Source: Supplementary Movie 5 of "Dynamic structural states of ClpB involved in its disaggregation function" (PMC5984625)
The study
The authors use high-speed atomic force microscopy (HS-AFM) to film purified Thermus thermophilus ClpB, an ATP-driven AAA+ protein that forms ring-shaped hexamers, and test how nucleotide and mutations affect its oligomers.

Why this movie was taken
It belongs to a series of ΔN-TClpB (N-terminal domain deleted, used as wild type) at different ATP concentrations. Protein preincubated with 2 mM ATP at 55 °C was placed on bare mica and imaged in buffer with ATP at 25 °C. No cells or fluorescent markers are present. Colour shows height: brighter is higher. The AAA2 side preferentially faces the mica. Single panel, 0.1 s per frame, shown in real time, with a clock in seconds; a title card comes first. No scale is given for this movie.

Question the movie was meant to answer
What do the shape and surface height of a single ClpB oligomer look like over time at millimolar ATP?

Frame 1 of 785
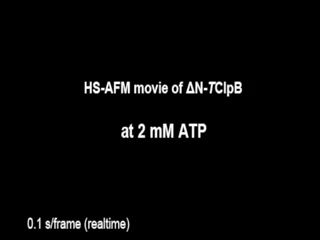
ClpB is a bacterial disaggregase that rescues proteins from aggregates, in cells working with the DnaK chaperone system. Each subunit carries two ATPase modules, AAA1 and AAA2, plus a coiled-coil middle domain that regulates activity and docks DnaK. Six subunits assemble into a two-tiered ring, with ATP bound at the interfaces between neighbours. From other work, pore loops grip a substrate polypeptide and thread it through the central channel as ATP is hydrolysed, and cryo-EM of ClpB and its yeast relative Hsp104 shows that the subunits can also sit in a staggered spiral. The N-terminal domain is deleted here, so with AAA2 preferentially on the mica, the probe should mostly touch the AAA1 face.

The experiment asks whether one oligomer fuelled by millimolar ATP keeps a flat, closed ring or changes shape and height as its subunits cycle. Sampling at 0.1 s can catch slow rearrangements, but faster ones would blur together, and 25 °C probably slows this thermophilic enzyme well below its natural rate.

No protein is visible yet: this frame is the title card, stating 2 mM ATP, although the supplement lists 3 mM. The oligomer's starting conformation therefore remains unknown; the preincubation with ATP at 55 °C makes assembled hexamers likely.

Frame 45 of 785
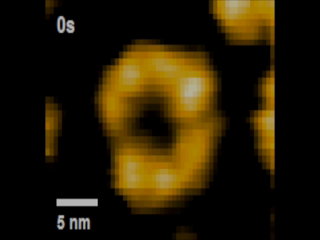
At the start of the record (0 s), ClpB is already assembled as a ring around a deep central depression, so at least this oligomer kept its assembly on mica. The ring isn't a flat, sixfold disc. By the 5 nm bar it measures roughly 16 by 21 nm, an oval somewhat larger than hexamers from cryo-EM, partly because the probe widens outlines. Its rim carries several unequal peaks, the highest on one shoulder. Two lower stretches on opposite sides separate an upper and a lower arc, and the one on the left is the thinner.

The lobes are probably AAA1 modules, but they can't be counted securely as six subunits. The dips may be loosened interfaces or subunits sitting lower, as expected if neighbours hold different nucleotides; uneven mica contact or tip shape could produce the same pattern. A single image can't show cycling, and the dimmed picture, probably a fade-in, makes later brightening an unreliable sign of height change.

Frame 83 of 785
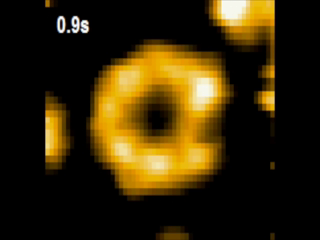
ClpB is flexing as a ring without falling apart, and it does so faster than a second: the two arcs have already closed into a more compact ring, about 17 by 20 nm, by 0.1 s. It then loosens and closes again. A gap opens on the right at 0.3 s, the ring stretches to about 16 by 23 nm at 0.4 s with the left-hand dip reopened, and the dip recurs at 0.6 s. At 0.7 s the lower half stands much higher and covers part of the pore. By 0.8 s the left side has filled, and at 0.9 s about six unequal peaks surround the pore, plausibly one per AAA1 module, though the top is too smooth to count securely.

The subunit interfaces therefore seem to loosen and re-form reversibly, with changes as fast as one 0.1 s scan. Both the left side and the right side take part, and a notch remains on the right beside the highest subunit. Mixed nucleotide states could drive this, but thermal motion or probe force could too, and no hydrolysis step is visible. The 0.7 s rise has a straight edge, so it may be a jump partway through the scan or a brief tip error.

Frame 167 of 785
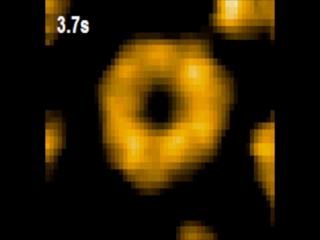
ClpB opens once more and then settles into a closed ring that lasts for over two seconds. The left-hand joint is low again at 1.0 s. At 1.3 s the oligomer stretches to about 16 by 22 nm, with the left dip and the notch beside the highest subunit both open. By 1.4 s the ring has closed, and it stays closed through 3.7 s, so the loosened interfaces on both sides were temporary. The neighbouring AAA1 modules have probably packed back together, as expected if ATP rebinds at their interfaces, though thermal motion could also do it.

Within the closed ring the high shoulder subunit stays prominent until about 3.0 s, fluctuating from scan to scan. It then comes down toward its neighbours' level, and at 3.3 s the lower-left subunit matches it. The difference around the rim is smaller by 3.7 s, which suggests a flatter ring. The high point never clearly travels from subunit to subunit, so sequential cycling isn't supported here, though steps faster than the sampling could be missed. The oligomer on the right touches ClpB repeatedly between 1.5 and 2.7 s while the ring stays closed, so contact alone doesn't pull it open.

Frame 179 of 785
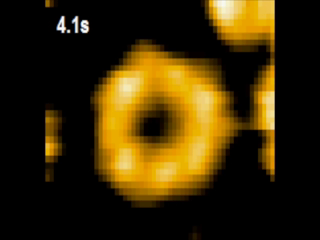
ClpB holds its closed ring while individual subunits keep changing height, so the flattening at 3.7 s didn't last. The shoulder subunit rises again by 3.8 s, with a shallow dip reopening beside it. At 3.9 s the subunits on the lower side stand slightly higher than the shoulder, at 4.0 s the shoulder is highest again, and by 4.1 s an upper-left subunit, low at 3.7 s, has overtaken it. The high point thus jumps across the ring and back, which fits subunits moving partly independently better than orderly passing to the next neighbour, though a few such shifts can't settle it. ATP turnover and thermal motion remain possible drivers. The overall brightening is shared by neighbouring oligomers, so it is probably partly baseline.

Six peaks now surround the pore, the best support yet for a hexamer, although one is weak. A bump on the right rim at 3.9 and 4.0 s becomes a faint bridge to the next oligomer. It could be a flexible middle domain, but that neighbour's abrupt edge suggests it jumped during the scan.

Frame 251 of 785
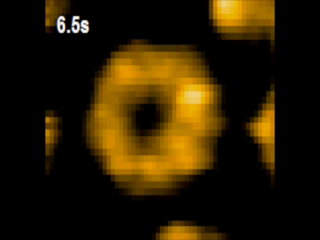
ClpB breaks its ring open and then reseals it, apparently without losing a subunit. The left-hand interface sags first, at 4.2 s and again at 4.4 to 4.5 s, but it seals each time within about 0.1 s, and the ring is compact and closed from 4.6 to 5.1 s. At 5.2 s a different interface, at the top, parts almost completely within one scan and stays open through 5.5 s. The right arm swings out toward the upper-right oligomer. At 5.3 s the left joint is low as well, leaving the upper-left part of the ring between two weak joints. The top has rejoined by 5.6 s. The left dip returns at 5.7 to 5.8 s and briefly at 6.1 s, with closed rings between, and is filled from 6.2 s.

Interfaces that lose ATP or hold ADP would be expected to weaken like this, and rebinding could reseal them, but probe force could also open the ring. The swung-out arm touches the upper-right oligomer only once the top is already open, so a pull from there probably didn't start it. An open ring might also be a staggered spiral, though a top view can't settle that.

The shoulder subunit is the highest in most views, so the upper-left peak at 4.1 s was brief and gives no sign of sequential passing. The dimmer ring at 6.5 s is not clear evidence of lowering, since neighbours dim too.

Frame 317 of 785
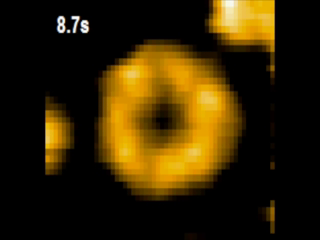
ClpB now spends about two seconds as a closed ring: between 6.5 and 8.7 s the pore stays open, the ring keeps its overall size, and no interface parts as one did at 5.3 s. The opening was therefore a brief excursion, and the oligomer can return to a stable closed state with millimolar ATP present, probably because most interfaces are nucleotide-bound and tightly packed.

The subunits still aren't level. The shoulder subunit is highest in most views, but at 8.6 s the upper-left subunit stands slightly above it, and by 8.7 s the two match while two lower peaks stand out, making the rim more even. Neighbouring oligomers brighten too, so only this relative evening, not a whole-ring rise, is meaningful. It again shows no sequential passing.

A blunt bump recurs on the right rim, including at 6.8 and 8.3 s when the neighbour has largely withdrawn, so contact alone doesn't explain it. A subunit shifting outward is possible. A single middle domain swinging out is less likely to be caught, because in other work it flips within microseconds [PMC6440998], far faster than this scan. Probe drag is at least as likely, since another ClpB oligomer filmed the same way shows a similar bump on the same side.

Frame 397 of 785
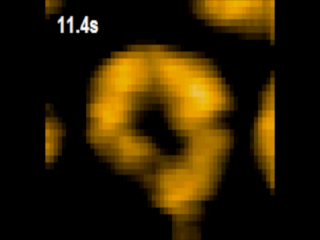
ClpB leaves its closed state in three separate openings. The ring stays closed through 9.6 s, so this spell lasted over three seconds. At 9.7 s the left-hand interface nearly parts and the lower arc drops outward, stretching the oligomer to about 22 nm, but by 9.8 s it has closed again. It holds until 10.9 s. At 11.0 s the left to lower-left joint is almost parted for one scan, with a notch just below the shoulder subunit, the weak spot seen at the start. From 11.1 to 11.3 s the ring is closed once more. At 11.4 s it opens at another place: the lower-left lobe belongs to the upper arc, and the deepest dip lies between it and the bottom subunit. The lower arc now sits lower and outward, stretching the pore.

Different interfaces can thus give way a few tenths of a second apart, with a sealed ring between. Changing nucleotide occupancy could do this, but it is not a weak joint stepping steadily around an open ring, so it says little about sequential hydrolysis. ClpB touched its right neighbour at 10.0 and 10.1 s without opening and had no visible bridge at 11.0 s, so contact probably didn't start the split. Material below touches the displaced arc at 11.4 s and may pull on it, though, and a scan jump could exaggerate the arcs' offset.

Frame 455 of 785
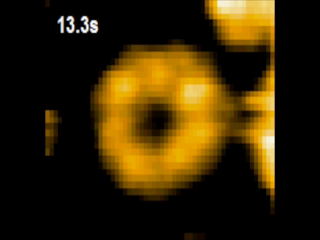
ClpB stays split for about a second and a half, then snaps back into a closed ring within a single 0.1 s scan, again apparently without losing a subunit. The joint below the shoulder subunit loosens further at 11.6 to 11.7 s and partly refills at 12.0 s, when the bottom subunit stands much higher. At 12.2 s the gap beside that subunit has parted nearly to background, leaving a C-shaped oligomer. At 12.6 s the lower-left lobe sits with the lower arc instead of the upper one, so the weak joint has stepped back to where it was at 11.0 s. That reversal weakens any case for directional sequential hydrolysis, although streaks and straight edges at 12.5 and 12.7 s suggest jumps during the scan.

The ring is still split at 12.9 s, and at 13.0 s both joints have sealed around a rounder pore, probably because nucleotide rebinding or thermal repacking restored the interfaces. The tether below is absent at 11.7 s while ClpB is still split, and the right neighbour touches the closed ring from 13.1 to 13.3 s, so contact alone doesn't dictate opening. The shoulder subunit is again the highest at 13.3 s.

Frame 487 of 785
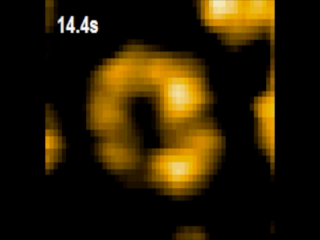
ClpB opens again after barely a second as a closed ring, and the same two regions give way. At 13.6 s six or seven fairly even peaks surround the pore. The ring then stretches into an oval by 14.0 s, and its lower-right side sinks. At 14.1 s the bottom subunit swings outward and its joint with the lower-left subunit opens. At 14.2 s the lower-left subunit is loosened from both neighbours; by 14.3 to 14.4 s it has rejoined the upper arc, while its joint with the bottom subunit has almost parted and the notch below the shoulder subunit has deepened. That leaves about four subunits facing a two-subunit arc, whose bottom member has risen to nearly match the shoulder.

These recurring sites suggest that particular interfaces are persistently weak, perhaps from slow nucleotide exchange or uneven mica contact, rather than weakness travelling steadily around the ring. The right neighbour bridges to the ring at 13.7 and 13.9 s but is separate when the joint opens, so it isn't holding ClpB open, though it could have helped stretch it. Material below touches the swung-out subunit at 14.1 s and could be pulling it. A straight edge above the bottom subunit at 14.4 s suggests a mid-scan jump, which may exaggerate the offset.

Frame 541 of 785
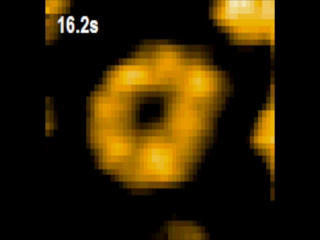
ClpB stays split and oval for over a second, then returns to a compact closed ring abruptly. The joint between the lower-left and bottom subunits refills a little at 14.6 to 14.7 s and again around 15.0 to 15.2 s, but never seals. At 15.3 s both weak joints are open at once and the pieces stand close together, with the gap beside the bottom subunit down almost to background. The oligomer is oval again from 15.5 s, with that joint still low at 15.7 s. By 15.8 s the pore is round and both joints have filled, and the ring stays closed through 16.2 s. The partial refillings look like failed attempts, and the final closure takes about one scan, probably through nucleotide rebinding or thermal repacking, with probe force still possible.

The shoulder subunit stands well above most of the others until about 15.6 s and the bottom subunit until 15.7 s; both come closer to their neighbours as the ring closes, so open joints and uneven height go together here. The right neighbour touches the closed ring at 15.9 s without opening it.

The rim at 16.2 s shows about seven peaks, so my earlier hexamer count is less secure; an extra peak could be a middle domain, a scan jump or a seventh subunit.

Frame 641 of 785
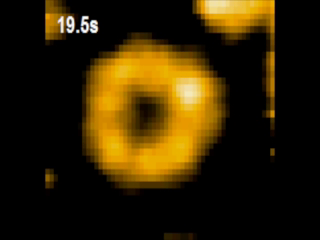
ClpB settles into its longest closed spell so far: no interface parts in any scan from 16.2 to 19.5 s, even when the ring becomes slightly oval at 17.8 s. The joints that opened earlier can therefore hold for more than three seconds, probably with nucleotide bound and neighbouring subunits well packed. The right neighbour bridges to the ring several times in this spell, as at 17.0, 17.6 and 17.9 s, without opening it.

Individual subunits still move within this closed ring. The bottom subunit, level with the highest at 16.2 s, drops to its neighbours' level by 16.7 s. The shoulder and lower-right subunits stand high together at 18.4 s; the lower-right one sinks by 19.0 s. The lower-left subunit is the highest for one scan at 19.2 s, with a straight edge that may mean a scan jump, and the shoulder is clearly highest at 19.5 s. This weakens my earlier link between open joints and uneven height, and shows no orderly passing of the high point. Local nucleotide changes or thermal motion could drive it.

The right-rim bump at 18.4 s appears with the neighbour largely withdrawn, so it needs no contact, but the distorted outline in that scan leaves probe drag possible. The peak count remains six or seven.

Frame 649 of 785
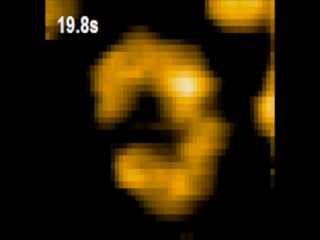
ClpB ends its closed spell abruptly: between 19.7 and 19.8 s, one scan to the next, the joint between the left and lower-left subunits parts to background level, making this the widest break so far. The lower arc swings down and outward about the right side, where the joint below the shoulder subunit sags but still holds. The oligomer becomes a C about a quarter longer than the closed ring, and its pore opens sideways.

The same two regions yield again, supporting persistently weak interfaces. Loss of ATP at one interface could release the strain held in the closed ring, but hydrolysis isn't visible. The right neighbour touches ClpB at 19.6 s but has let go by 19.7 s, before the break, so a steady pull from it is unlikely. Probe drag may still have helped, and a mid-scan jump could exaggerate the arcs' offset.

Height becomes uneven before the joint fails. At 19.6 s the upper-left subunit stands highest in a still-closed ring, and at 19.7 s it and the shoulder both tower over the rest around a widened pore; by 19.8 s the shoulder dominates again. The joint that breaks lies beside neither of these high subunits, so uneven height can precede opening without predicting where it occurs.

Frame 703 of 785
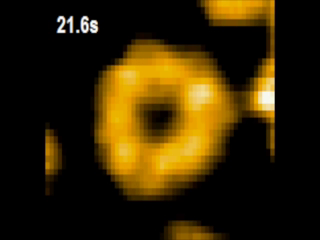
ClpB reseals its break only weakly, closes for a moment, then opens wider still before recovering a closed ring. The left-hand joint is parted at 19.9 s, and by 20.0 s a low bridge spans it while the lower-left and bottom subunits rise far above the rest. At 20.3 s the ring is closed and fairly level for a single scan. The left joint weakens again at 20.4 s, and the same lower side stands very high a second time at 20.5 to 20.6 s. Height offset beside a weak joint, repeated twice, would fit a spiral-like opened ring, but these brief rises could also be a probe error or something passing over the top.

By 20.9 s the left joint has parted to background, and at 21.0 s the left subunit is missing from view, so this gap exceeds the one at 19.8 s. By 21.1 to 21.2 s a separate lobe fills the place, loosely joined. The left joint nearly parts again at 21.4 s, and by 21.6 s the ring is round and more even. The same subunit probably swung aside or moved too fast to image; detachment and rebinding, or exchange, can't be excluded. Nucleotide rebinding may restore its interfaces. The right neighbour touches the closed ring at 21.6 s, but is separate at 21.0 s.

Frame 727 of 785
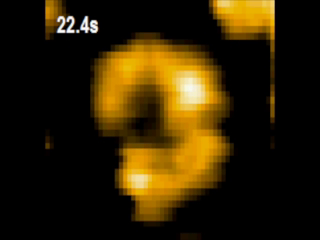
ClpB breaks open again after only about half a second as a closed ring, in the same way as at 19.8 s. All joints hold through 22.1 s, while the highest point moves between the shoulder, lower-right and lower-left subunits without a consistent order. By 22.2 s the left-hand joint and the one below the shoulder have both sagged, and the lower arc has moved downward. At 22.3 s the left joint has parted to background level, while the right one is notched but still connected, leaving a C hinged there that persists at 22.4 s.

The repeated pattern strengthens the case for one interface that breaks and an opposite one that bends, probably because neither is always held by ATP. The shoulder and lower-left subunits now stand highest, each beside one of these joints, which would fit a tilted or spiral-like open state but doesn't prove it. The right neighbour is detached during the break, so a steady pull from it is unlikely; probe force remains possible. Straight edges at 22.2 s suggest motion mid-scan.

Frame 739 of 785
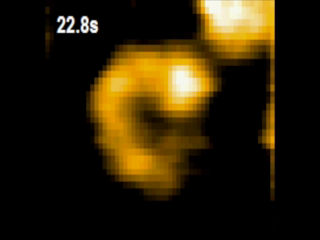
ClpB reseals the interface that had just broken, then opens on the opposite side and appears to lose part of its lower arc. By 22.5 s the lower-left subunit has shifted back toward the upper arc, and the joint below the shoulder subunit has thinned to a low bridge. By 22.6 s the left side is continuous, while the lower-right arc, with one very high peak, is weakly held at both ends. By 22.7 s that peak is gone and the oligomer covers nearly a fifth less area, leaving a C with a low tail; at 22.8 s only low, streaky material fills the gap.

One or two subunits may have detached, as expected if ATP no longer stabilised both flanking interfaces. The streaks could equally be a tethered subunit moving faster than the scan, like the one missing at 21.0 s that was back within 0.2 s. The upper-right oligomer meets the shoulder subunit at 22.7 to 22.8 s, just as the arc vanishes, so a tug or a transfer between oligomers can't be excluded, although the contact is not beside the gap. Probe force also remains possible.

My earlier picture of a fixed breaking joint and an opposite hinge was too simple: either side can give way.

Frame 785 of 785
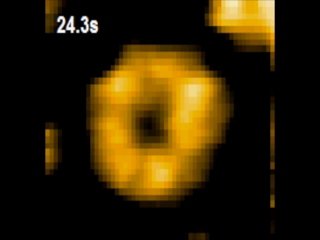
ClpB regains a complete ring about one second after appearing to lose part of its lower arc, so the missing material was more likely mobile than gone. Streaky material fills the gap at 23.0 s. At 23.1 to 23.2 s a high, straight-edged arm reaches out from the lower side without joining the shoulder subunit, and by 23.5 s only a faint loop remains. At 23.6 s the lower-right arc is back with one very high peak, and at 23.7 s the ring is round and closed. It loosens once more: at 23.9 to 24.0 s the same arc stands high and is weakly joined at both ends. By 24.1 s the joints have filled, and the ring stays closed and uneven through 24.3 s, probably stabilised by nucleotide rebinding or thermal repacking. These reversals suggest a tethered segment moving faster than the scan, though detachment and rebinding or exchange remain possible, since in a companion movie the same construct does hand part of a ring to its neighbour.

At millimolar ATP, then, this oligomer repeatedly switches between closed rings and split or C-shaped forms while its subunit heights fluctuate. The open forms may include spirals, but I see no consistent order around the ring, and this movie alone can't separate ATP-driven motion from thermal motion or probe force.

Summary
ClpB is a ring-shaped AAA+ disaggregase. From other work, ATP bound between neighbouring subunits holds the ring together, and hydrolysis drives substrate threading through the central pore. Here one ΔN-TClpB oligomer, probably seen from its AAA1 side, kept changing shape on mica. It flexed between oval and compact within single 0.1 s scans until 1.3 s, then stayed closed until 4.1 s. The left joint sagged briefly at 4.2 to 4.5 s, and the top parted from 5.2 to 5.5 s. From 6.2 s the ring was closed, apart from one-scan openings at 9.7 and 11.0 s, until it split from 11.4 to 12.9 s. It split again from 14.1 to 15.7 s, then held closed for almost four seconds. From 19.8 s it opened repeatedly as a C, with a subunit missing from view at 21.0 s and part of its lower arc at 22.7 s. It was complete by 23.7 s, loosened at 23.9 to 24.0 s, and ended as a closed, uneven ring. Nucleotide exchange probably contributes, but thermal motion and probe force could too.

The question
The movie partly answers it. The oligomer alternates between closed rings, about 17 by 19 nm including probe broadening, and split or C-shaped forms up to 23 nm long, and it recovers each time. It is clearly closed in roughly two thirds of scans and clearly open in about a quarter; most openings and final closures complete within one scan. Its surface is rarely level: the shoulder subunit is highest in nearly three quarters of scans, but the upper-left (4.1 s), bottom (15.7 s) and lower-left (20.0 s) subunits also rise. The high point shows no consistent order around the ring. Absolute heights can't be given, because there is no height scale and overall brightness drifts. The forms with two loose, opposite joints resemble the half-spiral class described from HS-AFM of this protein [PMC8376356], but a top view doesn't prove it. A companion oligomer at 10 μM ATP opened in under 1% of scans, and one at 1 to 2 mM in about a tenth, which fits a role for ATP. With one oligomer each, different crowding and an uncertain ATP concentration, the cause stays open.

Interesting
First, when the ring is open, its weakest joint lies on the left to bottom side in about four scans out of five, often with a notch below the shoulder subunit opposite; exceptions include the top (5.2 to 5.5 s) and right (22.7 s). This could mean slow nucleotide exchange at particular interfaces, or uneven mica contact. The right neighbour is an unlikely cause: it touches ClpB in 25 scans, and the ring is clearly open in only one of them. I am confident of the pattern, not the cause. Mapping break sites in many oligomers, at several probe forces and on another surface, would test it.

Second, material vanishes and returns: one subunit between 21.0 and 21.2 s, and part of the lower arc between 22.7 and 23.7 s. A tethered, fast-moving segment seems likelier than loss. Exchange is a real alternative, because in a companion movie of this construct a ring opens and passes a segment to its neighbour within half a second. Faster scanning, and subunit-exchange FRET in solution, could separate these.

Third, the ring opens and closes within 0.1 s, yet closed spells last seconds. Other work on this species' ClpB with 2 mM ATP and substrate gives about one ATP hydrolysed per second [PMC12917000]. The waiting times, but not the movements themselves, could therefore be set by nucleotide turnover; this is a guess. Comparing dwell times across ATP concentrations and with a slowly hydrolysed analogue would test it. The bump on the right rim (6.8, 8.3, 18.4 s) is weaker evidence: a similar one appears on the same side of another oligomer, and the middle domain flips within microseconds [PMC6440998], so probe drag may explain it.

